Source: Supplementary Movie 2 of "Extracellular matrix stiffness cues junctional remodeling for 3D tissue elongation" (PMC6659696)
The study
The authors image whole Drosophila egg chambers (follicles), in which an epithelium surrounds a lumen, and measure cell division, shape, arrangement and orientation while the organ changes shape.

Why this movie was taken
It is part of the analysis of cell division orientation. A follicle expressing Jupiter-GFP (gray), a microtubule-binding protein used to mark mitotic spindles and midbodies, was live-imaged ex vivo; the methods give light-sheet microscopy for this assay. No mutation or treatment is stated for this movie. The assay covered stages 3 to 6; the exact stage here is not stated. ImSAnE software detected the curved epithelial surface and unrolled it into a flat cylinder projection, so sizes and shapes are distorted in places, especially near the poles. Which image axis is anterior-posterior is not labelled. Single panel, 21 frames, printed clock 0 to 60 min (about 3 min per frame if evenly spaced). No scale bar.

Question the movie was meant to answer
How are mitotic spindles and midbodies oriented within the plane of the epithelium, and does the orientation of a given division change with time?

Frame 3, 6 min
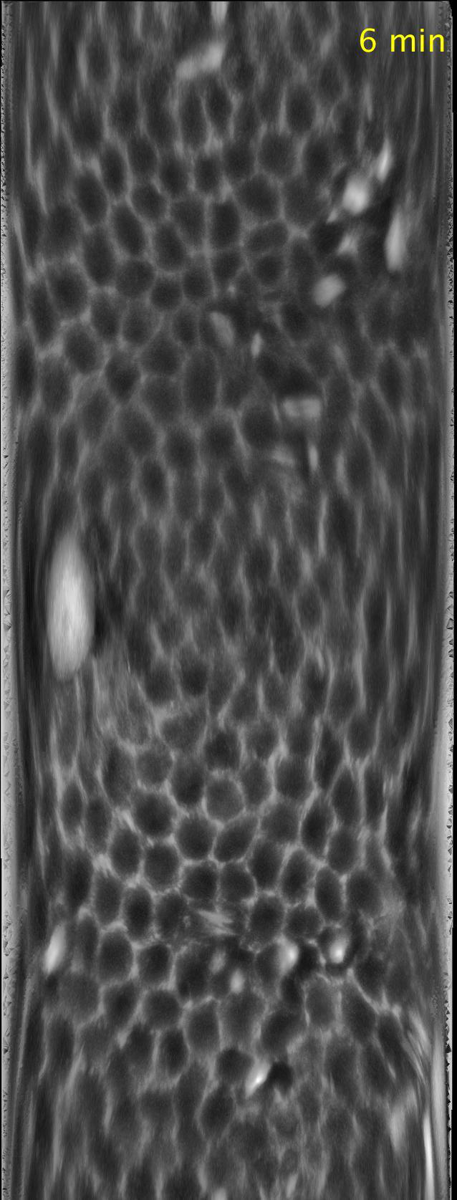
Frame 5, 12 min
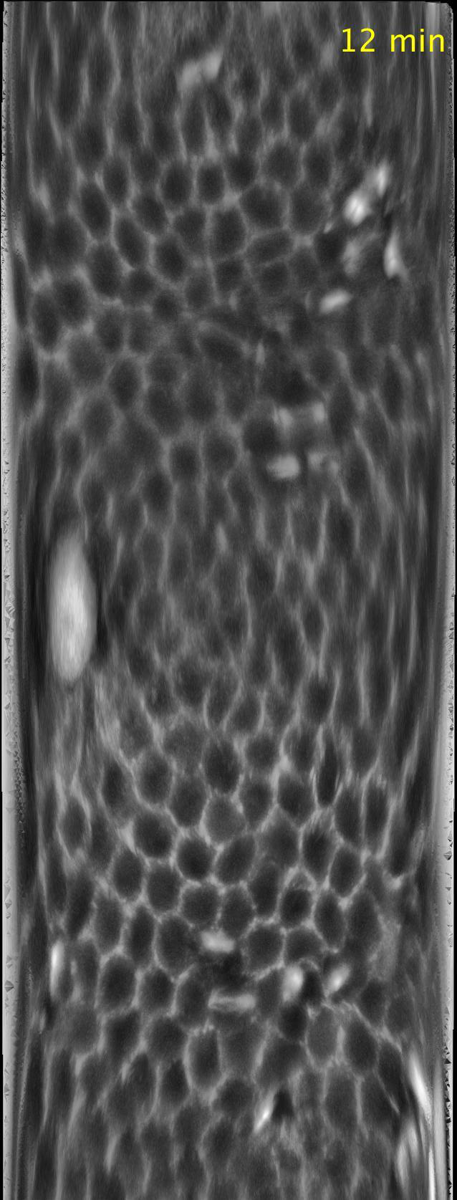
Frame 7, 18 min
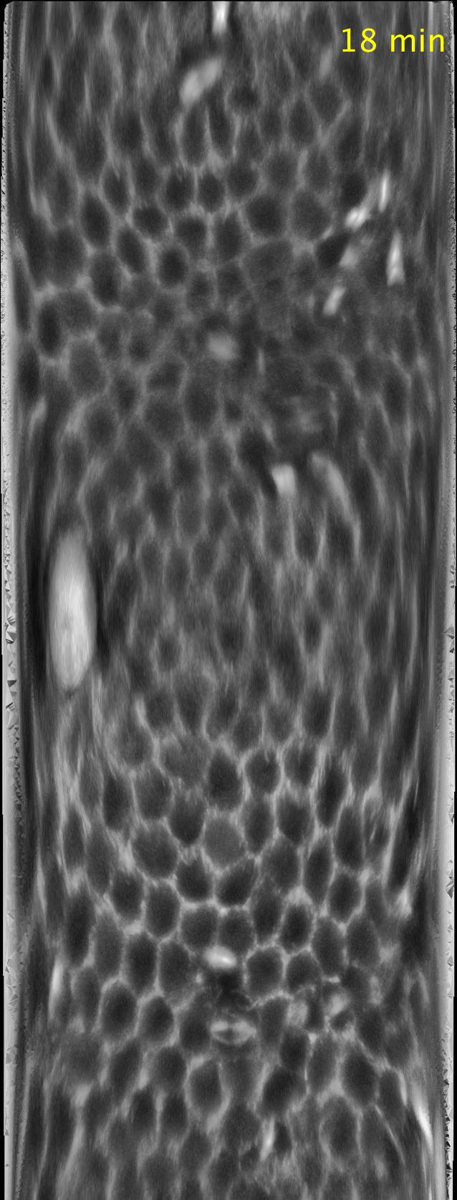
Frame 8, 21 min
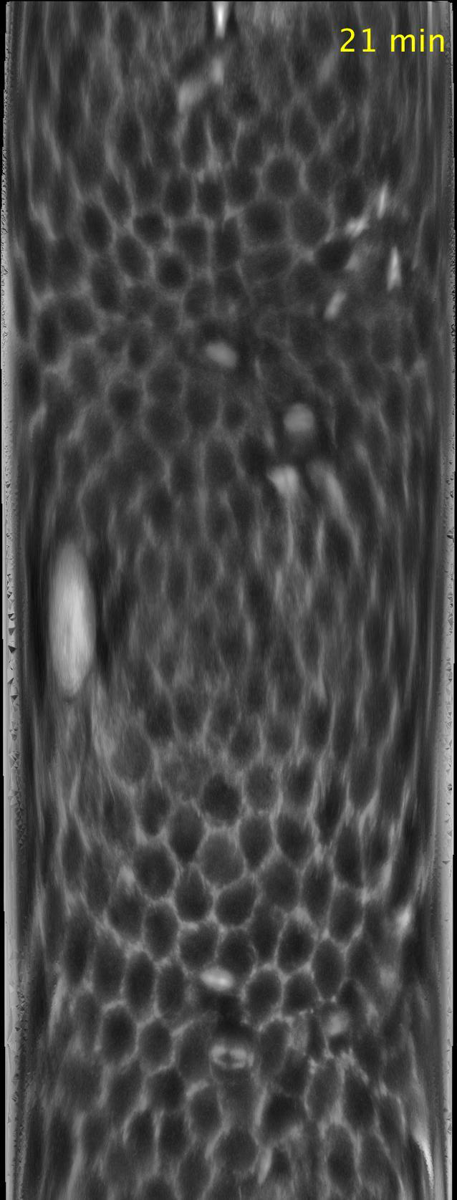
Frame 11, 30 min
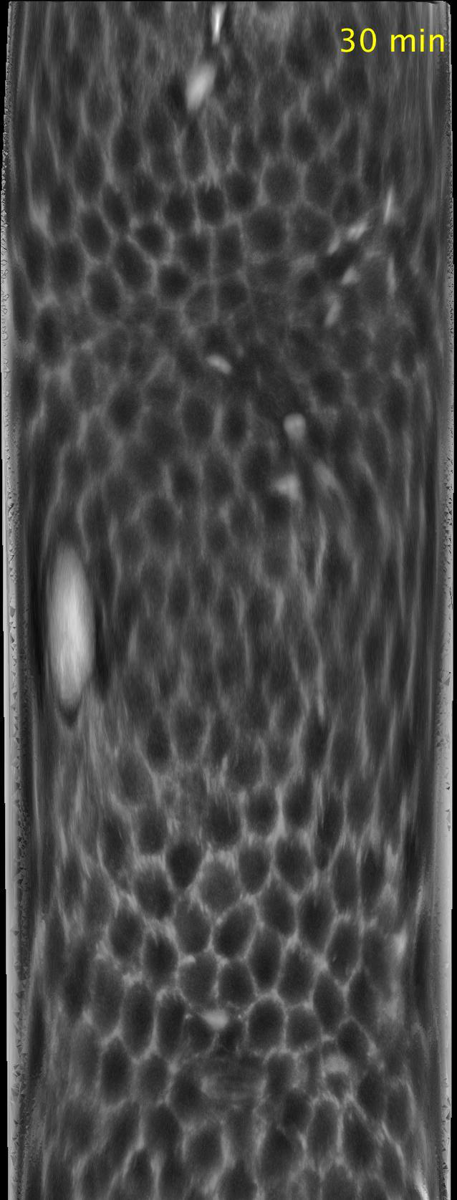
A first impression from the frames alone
One spindle swings, rocks and settles before anaphase, and its late bundle then leaves the anaphase axis. Seen: two foci lying obliquely (frame 3) become one bar that swings to nearly anterior-posterior (AP) by frame 5. The lens tilts at frame 6, flattens at frame 7, holds through lobe separation (frames 9-11), then becomes a wedge and a bar tilted by about 45 degrees (frames 13-15). Angle is therefore variable early, stable around anaphase and variable again late. This bears directly on the question: an early spindle or a late midbody can each misreport the division axis. Inference: the stable window is when cortical pulls balance, and the late tilt comes from daughters and neighbours rearranging around the bridge.

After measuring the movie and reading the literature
A dividing cell's spindle rocks, settles, then tilts
In one cell of a fly egg chamber the division spindle swung by tens of degrees before lining up with the organ's long axis, and after the chromosomes had been pulled apart the leftover bundle of microtubules sat roughly 35-45 degrees off that line at its peak, more than in the four other divisions that could be scored.

Three tests that the idea needs cannot be done here: depth (only an unrolled layer is supplied), daughter position (no membrane or chromosome marker) and the role of cortical pulling (no perturbed spindle movie). What follows is about angles in the projection.

The cell is the one under the yellow arrowhead in the paper's Fig 3c. Its spindle foci lie about 22 degrees off the anterior-posterior axis at 0-3 min, about 50 at 6 min and 3 at 12 min, rock back to 23 at 15 min, then stay within about 12 degrees to 27 min, and less certainly to 30 min. Tissue round it turns at most 2.2 degrees per frame. The 15 min rock is at constant length; the larger early swing accompanies shortening from 51 to 34 px and may include tilt.

The later bundle is off axis, but how far and for how long depends on the measure. Outline, bright core and fibre direction agree only near 42 min, at 35-45 degrees. The core then falls towards the axis; the fibre direction stays at 36-39. I therefore do not claim a return.

Counting the other divisions narrows the claim. Early swings of at least 20 degrees occur in 5 of 5 scorable divisions. A quiet window before anaphase occurs in only 2 of 4: both Movie 3 cells were still turning at or just before anaphase, which fits the paper's statement that alignment often comes late. A shift between anaphase fibres and the first bundle occurs in 5 of 5 scorable divisions, about 20-35 degrees in four and about 40 in the target. Directions differ (3 one way, 2 the other). The top cell keeps its new angle for half an hour; the Movie 3 cells partly go back. Anaphase fibres are faint in the target and the neighbour (coherence 0.19-0.25), so those sizes are soft.

Thus "variable early" is solid and ordinary; "stable around anaphase" is true of this cell but not a rule; "variable late" is seen, of mixed size, and may be real turning of the bridge or a depth effect. Balanced pulls and daughter rearrangement are untested. A line below the bundle that stays near vertical hints that the daughters did not turn together.

The paper reports early spindle variability and plots midbody angles (Figs 3d, 5d; Supp Figs 2c, 3e, 4o), not a late shift. Wing-disc work has the early rule; mouse skin has late reorientation out of plane. Because the paper's stage 5-6 midbodies cluster along the axis, a late shift cannot dominate its result. This is a new case of a known kind.

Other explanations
(a) Frame shear, follicle rotation or map distortion: against, tissue turn at most 2.2 deg round the target and 3.3 deg round the top cell. About 3%. A constant stretch of the map would alter angle sizes but not create changes.
(b) Out-of-plane tilt through a thin unrolled layer: possible for 6-9 min in the target (51 to 34 px); unlikely for the 15 min rock. Share of the early swing about 30%.
(c) Late shift is a depth/projection effect of a bundle moving or fanning apically: for, fan shape in the target (axis ratio 1.4-1.7) and three disagreeing measures; against, sharp coherent bundle at 42 min (coherence 0.70) and a sharp shifted bundle in the top cell (0.65-0.78). About 40%.
(d) True in-plane turning of the bridge by daughters and neighbours (the reader's idea): same evidence in reverse. About 45%.
(e) Anaphase axis misread from faint splayed fibres, inflating the shift: real risk where coherence is 0.11-0.25 (target, neighbour). About 15%.
Only the original 3D stack separates (c) from (d).

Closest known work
PMC6659696 (source, opened): same cell shown; changing spindle angle and late AP alignment reported. Not shown: time course of this cell, late shift.
PMC4958339 (opened), nearest for the early part: wing disc, 22 mitoses, near-random early angles, oriented about halfway to anaphase and steady after, so early spindles "do not reliably predict division orientation". Differs: tissue, and tilt out of the tissue plane rather than angle within it.
PMC11165716 (opened passages): fly embryo, planar spindles "variably oriented" early; division reoriented in metaphase. Same plane, other tissue.
PMC6959978 (opened passages), nearest for the late part: mouse epidermis, daughters reorient within about 30 min of anaphase. Differs: out of plane, daughters tracked, correction to a final axis.
PMC7394549 (abstract only): worm division axis skewed by chiral flow.
Left as new: a planar, 20-40 deg late shift of the bundle from the anaphase axis in follicle cells (5 scorable divisions), cause untested.

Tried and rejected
Rejected shear, rotation and saturation as causes. Withdrawn from my first draft: that the target's late tilt clearly returns to AP (one measure only), that Movie 3's spindle settles before elongating (still turning), and that Movie 3 lacks a late shift (about 25 deg by fibre direction). Two-peak angle is unusable after 33 min. Magenta, second upper (upB) and right-hand bundles: unscorable or no anaphase seen. Daughter-centroid axis not securely scorable. Literature: 9 of 10 searches used; none found a late planar bundle shift in follicle cells, but the search covers titles and abstracts only.

